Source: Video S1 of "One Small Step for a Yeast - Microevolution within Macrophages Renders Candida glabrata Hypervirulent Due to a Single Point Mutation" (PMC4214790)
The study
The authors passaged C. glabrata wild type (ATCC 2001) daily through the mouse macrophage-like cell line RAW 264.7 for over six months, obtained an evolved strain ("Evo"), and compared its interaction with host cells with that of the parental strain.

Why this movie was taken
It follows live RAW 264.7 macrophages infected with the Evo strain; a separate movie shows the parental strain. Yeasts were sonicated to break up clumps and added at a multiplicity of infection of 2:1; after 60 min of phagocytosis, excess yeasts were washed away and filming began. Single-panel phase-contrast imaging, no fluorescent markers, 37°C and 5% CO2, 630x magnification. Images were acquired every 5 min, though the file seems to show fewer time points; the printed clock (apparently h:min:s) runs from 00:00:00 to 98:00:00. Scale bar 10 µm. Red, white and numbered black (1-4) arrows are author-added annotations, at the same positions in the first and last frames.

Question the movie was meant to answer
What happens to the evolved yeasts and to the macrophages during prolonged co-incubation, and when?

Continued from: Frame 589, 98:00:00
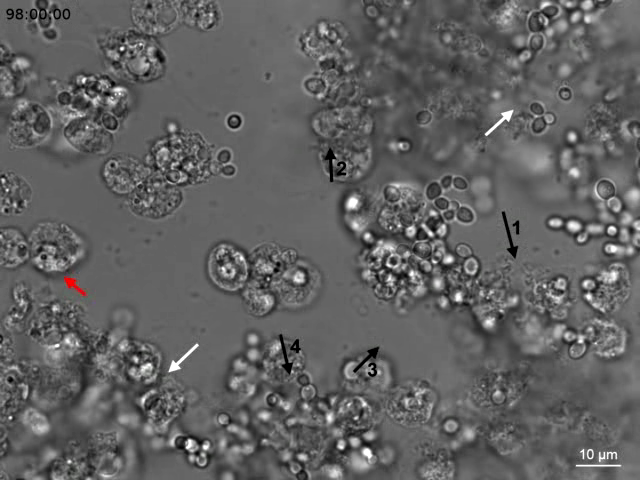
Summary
RAW 264.7 macrophages engulf the evolved *C. glabrata* and usually keep it enclosed. The yeast persists inside, probably buds slowly, and outlasts its hosts. At 0 h infection is light and most macrophages are healthy; over the next day they move, pile up and probably divide. Outside hosts, joined pairs appear from 2 h, a chain of four at 5 h and a branched cluster of more than a dozen cells by 11 h, so daughters bud but stay attached. Inside, the heaviest-loaded macrophage goes from about half a dozen yeasts at 1 h to more than a dozen by 26 h without swelling much.

Host death becomes clear at 22–24 h, spreads through the centre by 43 h, and overtakes most remaining cells by 64–77 h. Dying cells typically shrink and bleb, then swell and fade, often within an hour, suggesting apoptosis followed by membrane failure. Hosts with visible yeasts go the same way, most clearly the row-bearing one at 51:50. Their yeasts stay clumped in the remains. Cell movement nearly stops by about 80 h, the last spread macrophage retracts from 83 h, and yeast numbers have plateaued.

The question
The movie answers this partly. The evolved yeasts survive as intact-looking cells and probably multiply inside some macrophages, mainly in the first day; other loads stay level, such as the row of about five from 11 to 50 h. Outside, budding is better supported and early (2–11 h). It then slows: one pair shows no bud from 30:40 to 38:40, a chain gains about one cell in 46–50 h, and growth stalls by about 77–89 h. They form chains, not hyphae. Macrophages stay largely active for a day, die increasingly from 30–43 h, and have nearly all failed by 98 h.

The parental movie differs in timing. Most of its macrophages still look intact at 90–100 h and keep moving past 110 h, free yeasts become numerous only from about 80–90 h, and widespread host death comes near 130–140 h. So age of the culture alone does not explain the earlier collapse here. This is one field per strain, with no uninfected cells or viability markers, so the movies cannot show how yeasts cause these deaths or that yeasts remained alive. I never clearly see yeasts burst a host.

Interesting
1. Daughters stay joined in branched chains (5, 11, 19 and 98 h). This could mean incomplete septum formation or separation, and might hinder uptake. I am confident of the chains, not the cause: two separate pairs at 31:30 may have stuck into a four-cell chain by 34 h, and parental yeasts also lie in touching groups late in their movie. Clumping has been linked to virulence in other *C. glabrata* isolates [PMC8809326]. Calcofluor staining, electron microscopy and sequencing of chitin-synthesis and separation genes, with allele swaps into the parent, would test it.

2. Host death tracks visible yeast load poorly in time: apparently unloaded cells die early, while a row-bearing host lasts until 51:50 and another until 64:40. Elsewhere, heavily loaded human macrophages burst after 2–3 days, and higher load speeds this [PMC12977481]; here loaded and unloaded cells bleb and then swell alike. Shared stress, such as nutrients used up by fast early growth outside or soluble fungal products, is plausible; my confidence is moderate because hidden yeasts are possible. Uninfected and killed-yeast controls, medium exchange, fluorescent yeasts, and annexin V with propidium iodide would separate these.

3. Yeasts stay together after their hosts fail, in the packed mass from 46 h and the row-bearing corpse from 53 h, and a neighbouring macrophage covers part of the mass at 50 h. Attached daughters or corpse remnants may hold them, allowing transfer by engulfment. Retention is fairly certain, transfer speculative. Differently labelled macrophages, a phagosome marker and labelled yeasts would test it.

